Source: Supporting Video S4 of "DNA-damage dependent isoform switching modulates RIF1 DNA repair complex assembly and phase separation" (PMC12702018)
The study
The authors compare the long (RIF1-L) and short (RIF1-S) isoforms of human RIF1, which differ by a 26-amino-acid Ser/Lys-rich cassette in the C-terminal domain (CTD), in human cells and with purified proteins.

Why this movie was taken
It is a fluorescence recovery after photobleaching (FRAP) recording of a live U-2 OS cell transiently transfected with the GFP-tagged CTD of the short isoform (GFP-RIF1 CTD-S), about 24 h after transfection. Green is GFP-RIF1 CTD-S; the authors call its nuclear assemblies "anisosomes". The red arrow marks the anisosome targeted by the 488 nm laser (25% power, about 1 s). Single panel, confocal. According to the methods, recovery images were taken every 5 s for 3 min after bleaching; no clock is printed and the bleaching frame is not stated. Scale bar 10 µm. A companion movie shows the long isoform.

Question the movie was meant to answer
How do the fluorescence and shape of the targeted anisosome behave over time around the laser exposure, compared with its untargeted neighbours?

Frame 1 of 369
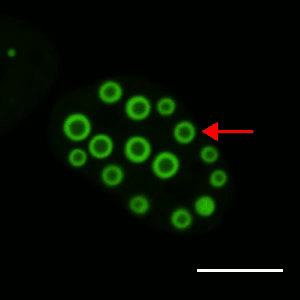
GFP-RIF1 CTD-S has condensed in this U-2 OS nucleus into about fifteen separate spherical bodies, leaving only a faint haze of protein in the nucleoplasm between them. RIF1 is known from other work to bind DNA and protein phosphatase 1, with roles in replication timing and double-strand break repair. Here only its C-terminal domain is expressed, without the 26-residue Ser/Lys-rich cassette, so these bodies report how that domain self-assembles, probably helped by overexpression.

Nearly all the bodies, roughly 2 to 3 µm across, are round shells with a dimmer core. The protein therefore concentrates in a rim around an interior that holds less of it, and the filled disc near one end of the nucleus may be a shell cut near its cap, or a solid body. Anisosomes described for RNA-binding-deficient TDP-43 have a liquid-crystalline shell around a liquid core. Round outlines fit surface tension, but cannot show whether this shell is fluid. A neighbouring nucleus is dim with one small focus, consistent with assembly depending on expression level.

Bleaching will test that mobility: refilling would mean molecules exchange with the nucleoplasm or along the shell, while persistent darkness would mean they are held. The targeted anisosome, a mid-sized one at the nuclear edge, still has an intact, bright rim like its neighbours, so no laser effect is visible yet.

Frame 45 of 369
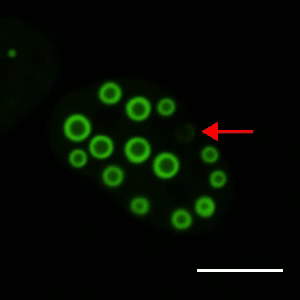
The laser has now destroyed most of the GFP fluorescence in the targeted anisosome, which kept an intact rim up to the image before and then dropped to about 14% of its starting signal. Bleaching removes light, not necessarily protein: a faint ring of similar size remains, slightly stronger toward the nuclear edge, so the shell probably persists with dark GFP-RIF1 CTD-S in it. That residue could be unbleached molecules or the first exchange. Neighbouring shells keep their shape and nearly all their brightness, with only the three closest about 5% dimmer, and the haze around the target also dips. The pulse therefore darkened the target and some of the nucleoplasmic pool beside it, which is the pool any refilling must pass through.

Independently, the filled body near the nuclear end has hollowed. Small dim spots appeared inside it before the bleach, gave way to an elongated gap and then a single round core. This favours the "solid body" reading over a shell cut near its cap: pockets poor in GFP-RIF1 CTD-S probably formed and fused, which would require a deformable interior. A focus shift remains possible, though neighbouring rings barely changed.

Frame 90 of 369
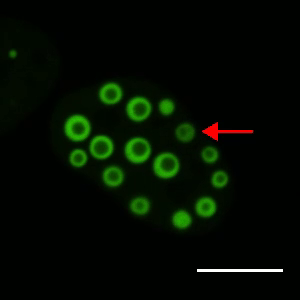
GFP-RIF1 CTD-S is mobile, and the bleached anisosome changed state as it refilled. By the next image, about 5 s after the bleach, its ghost ring had given way to a dim, even disc roughly a sixth narrower than the original body, so it probably lost its core then, and the timing points to the laser. It holds about a third of its starting fluorescence at that point and over half by now, although protein compacting into the focal plane may add to the early rise. The disc then became mottled and now has a weak central core, so it is hollowing again.

The incoming protein comes from the rest of the nucleus: over the first 15 s the three closest shells dimmed by 11 to 18% while most distant ones lost a few percent at most, and the haze around the target partly recovered. This gradient supports exchange through the dilute nucleoplasmic pool, which can carry a large flux.

Two untargeted anisosomes, first one near the nuclear end and later the target's small neighbour, abruptly became bright, filled and slightly smaller. They probably expelled their cores through the shell and closed, as a fluid shell could; refocusing is unlikely while nearby rings persist. Cores in some large shells now sit off-centre, and the largest shell, at the far end, has just begun to narrow its core and shrink.

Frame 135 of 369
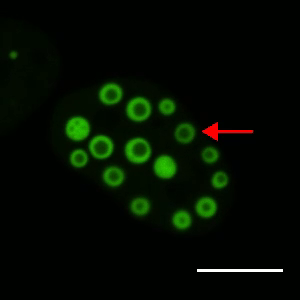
GFP-RIF1 CTD-S anisosomes are cycling between hollow and filled states, and two large untargeted ones have now collapsed at different times. The one near the far end of the nucleus, whose core had already narrowed, filled early. In the other, an eccentric core left the wall thin on one side, then vanished between one image and the next. That body shrank by about a tenth in diameter and its centre shifted away from the thin side, as expected if the core burst out there and the fluid shell closed around the gap. In DNA droplets, internal vacuoles likewise pop on reaching the droplet surface and push the droplet the opposite way [PMC10275875]. The visible core, about half the body's width, would account for only part of the shrinkage, so blur may hide some of it or the shell may also have compacted; a smaller, brighter body still argues against refocusing.

Rebuilding is slower: the first collapsed large body has developed several small dim pockets, and both previously filled bodies now have small central cores. Material poor in GFP-RIF1 CTD-S probably separates inside, and the pockets then fuse.

The bleached anisosome has gone on hollowing, with a clear core and slightly larger outline, but remains dimmer than its neighbours. Untargeted bodies do the same, so a direct pulse is not required, though imaging light could contribute.

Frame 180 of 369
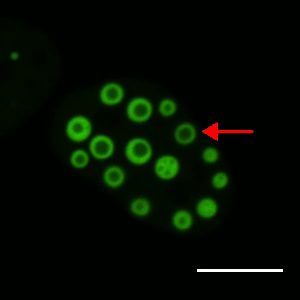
GFP-RIF1 CTD-S anisosomes keep cycling out of step, and both halves of the cycle are now clearer. In the largest body, at the far nuclear end, the scattered dim pockets became fewer and larger, then merged into one slightly off-centre core. This directly supports the proposed pocket fusion and needs a fluid interior. The large body that collapsed before the last note is following: its uniform interior became mottled, then developed several pockets. Both swelled slightly, so they are probably taking in nucleoplasmic fluid rather than only rearranging protein.

Three untargeted bodies along one nuclear edge lost their cores abruptly, one first and the other two together in the next image, and all three shrank. The largest of the three is the body that was filled when recording began and then hollowed, so it has returned to the filled state and shown that an untargeted anisosome can complete the cycle. Core release still fits best; a focus shift is unlikely because a nearby body kept its core. Their clustering might reflect a shared local trigger or chance.

The bleached anisosome remains dimmer than the large shells and has not collapsed again; its core has widened, its rim has thinned, and it is back to its original diameter of about 2.5 µm.

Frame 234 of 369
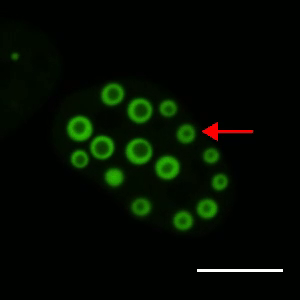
The bleached anisosome has now lost its core a second time, about 80 s after the first loss. Its thin-walled shell became slightly oval as the core shrank, then within about 5 s became a smaller, filled disc; faint mottling followed, and a small central core is opening again. The distortion suggests a fluid shell reshaping while its core escaped. There was no fresh bleach, since its fluorescence did not fall, so this collapse appears intrinsic, though imaging light could still contribute. Its GFP-RIF1 CTD-S signal is now close to that of its small neighbours but below the large shells.

The large body with several pockets gives the clearest fusion sequence so far: its pockets merged to two, then to one elongated core that rounded up, as interfacial tension in a liquid would produce. The body that was filled when recording began, now rebuilding after its recent collapse, also went from uniform to multi-pocketed to single-cored, while the smaller edge bodies mostly formed one core directly, perhaps because they have less room for separate pockets.

Meanwhile an untargeted shell on the opposite nuclear edge collapsed, becoming brighter and smaller, so the population remains out of step.

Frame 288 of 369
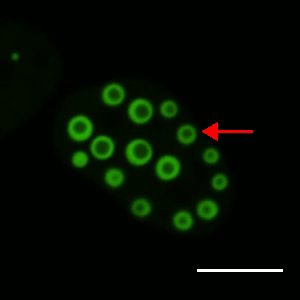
GFP-RIF1 CTD-S anisosomes mostly spent this interval in the slow, hollowing half of the cycle, with one abrupt core release. A small untargeted shell at the nuclear edge, unchanged in width and core size since recording began, became a smaller, brighter, filled disc between consecutive images about 5 s apart. Its core had only edged slightly off-centre beforehand. Its immediate neighbour, a larger thin-walled shell, kept its core, which argues against refocusing and suggests that release does not readily spread between adjacent bodies.

The nearby body that had collapsed earlier is rebuilding: its uniform interior dimmed gradually and now has a small central core. Growth is therefore slow and loss fast, but a shell that sat steady for over two minutes and then failed does not fit simple inflation to a bursting size. Chance rupture of a mature shell, for instance when its core drifts against the wall, would fit better, as in DNA droplets whose vacuoles pop on reaching the surface [PMC10275875]. Yet the large central shell held its strongly off-centre core throughout, so a thin wall alone does not set the timing.

The bleached anisosome's core has widened again and its outline is round. It is hollowing like its small neighbours at similar brightness, so bleaching left no lasting defect in this behaviour.

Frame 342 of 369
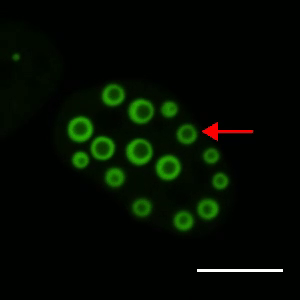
GFP-RIF1 CTD-S anisosomes can repeat the cycle individually. The target's small untargeted neighbour, which had already collapsed and rehollowed earlier, again lost its core abruptly and became a brighter, slightly smaller filled disc. It then dimmed gradually and now shows a small off-centre pocket. Release therefore leaves the body able to reseal and start again, as expected if its shell is fluid and most of its protein stays behind.

The filled body on the opposite nuclear edge is at a similar stage but further along: faint mottling has resolved into one small core. The large shells kept their cores, some still strongly off-centre. Larger bodies may take longer to reach release, perhaps because they have more volume to fill, but this interval is too short to establish that.

The bleached anisosome stayed round, its core widening slightly and its wall thinning, and did not collapse with its neighbour. This again suggests that each body sets its own timing. Its brightness is still near that of the small bodies, with no clear further recovery.

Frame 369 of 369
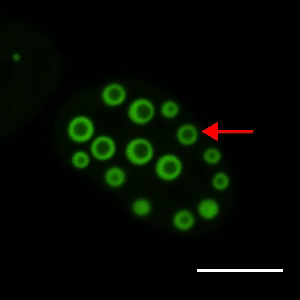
Core release continues to the end of the recording: two untargeted GFP-RIF1 CTD-S anisosomes, toward the lower end of the nucleus, began losing their cores in the same image. Both became slightly smaller, filled discs, and the smaller one kept a faint central dimness briefly before evening out, so residual core fluid probably cleared or mixed in. For the smaller this is its first collapse seen here; the larger is the body that was filled at the start, and it has collapsed for the second time, about 105 s after the first. The shell lying between them kept its core, so any common trigger did not affect every nearby body, and the timing may be chance.

The target's small neighbour is rebuilding, its off-centre pocket resolving into a small central core, while the large shells hold their eccentric cores.

The bleached anisosome remains a round shell with a wide core, about as bright as its dimmer small neighbours and with a little over 70% of its starting fluorescence. Overall, it lost its fluorescence and, within about 5 s, its core, but did not disperse; it refilled by exchange, rehollowed, and later collapsed and rehollowed as untargeted bodies do. This supports a fluid, exchanging condensate, but whether imaging light drives the cycling remains untested here.

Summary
The C-terminal domain of RIF1-S condensed into fifteen nuclear anisosomes, roughly 2 to 3 µm across, mostly shells rich in GFP-RIF1 CTD-S around poorer cores. No clock is printed, but a new image appears every 9 frames, and the 36 steps after the bleach match the stated 5 s for 3 min, so times here count from the first bleached image, frame 45. The laser cut the target's fluorescence to about 14%, leaving a faint ring. By 5 s the ring had become a narrower, even disc holding a third of the original signal, and by frame 90 (25 s) over half. The closest shells dimmed most while it refilled, which supports exchange through the nucleoplasm.

Meanwhile anisosomes cycled out of step. Small pockets appeared, grew and sometimes fused into one core. The core then vanished, usually within one 5 s step, leaving a smaller, filled body that hollowed again. The target rehollowed by frame 135 (50 s), collapsed again about 85 s after the bleach (between frames 180 and 234) and was hollow again to the end. These changes suggest a fluid, exchanging condensate that takes up and releases dilute-phase fluid, though release itself is inferred.

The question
The targeted anisosome lost most of its fluorescence and, within 5 s, its ring shape, without dispersing. It then reassembled a shell and regained its original diameter by frame 180 (75 s). Its fluorescence levelled at a little over 70% of the starting value, or about 80% after allowing for fading elsewhere, similar to its dimmer small neighbours and below the large shells (frames 1, 45, 90, 180, 288, 369). Changes of shape alter how much protein lies in the focal plane, so these fractions are approximate. It became slightly oval, collapsed and rehollowed a second time with no new pulse (234, 288).

Untargeted neighbours kept nearly all their fluorescence at the bleach but underwent twelve similar collapses, about one per body every three to four minutes. At that rate a collapse within 5 s of the pulse would be expected by chance only about one time in forty, so the laser probably triggered the first one. In the companion long-isoform movie the target kept its ring for about 25 s before filling, so bleaching need not collapse a shell at once. The movie answers the qualitative question clearly, but one target and no unilluminated control leave the cause of the cycling open.

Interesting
1. Anisosomes repeatedly hollow slowly and collapse suddenly (frames 90, 180, 288, 369). Rebuilding bodies swell, but several mature shells kept a constant width, one for over two minutes, before failing, so steady inflation to bursting is unlikely. In some, the core moved off-centre first, resembling vacuoles that pop at the surface of DNA droplets [PMC10275875]. I am confident about the cycling, moderately about core release, and unsure of the driver. Fast 3D imaging with a dilute-phase dye would test release; varying light dose or osmolarity would test the driver.

2. Pockets fused in larger bodies, while small ones mostly formed one core directly (frames 180, 234). RIF1-poor fluid may separate within a liquid interior, with body size limiting pocket number. I am fairly confident of fusion, less so of the size effect. Many bodies could be tracked in 3D and pocket number compared with volume.

3. All nine bodies narrower than about 2.5 µm collapsed at least once, three of them twice, but only two of the six larger ones did; the central shell kept its off-centre core throughout. Yet the two that collapsed were the largest of all, so size alone is not protective, and one nucleus is a small sample. Longer recordings relating collapse intervals to volume and wall thickness, in both isoforms, would test this.

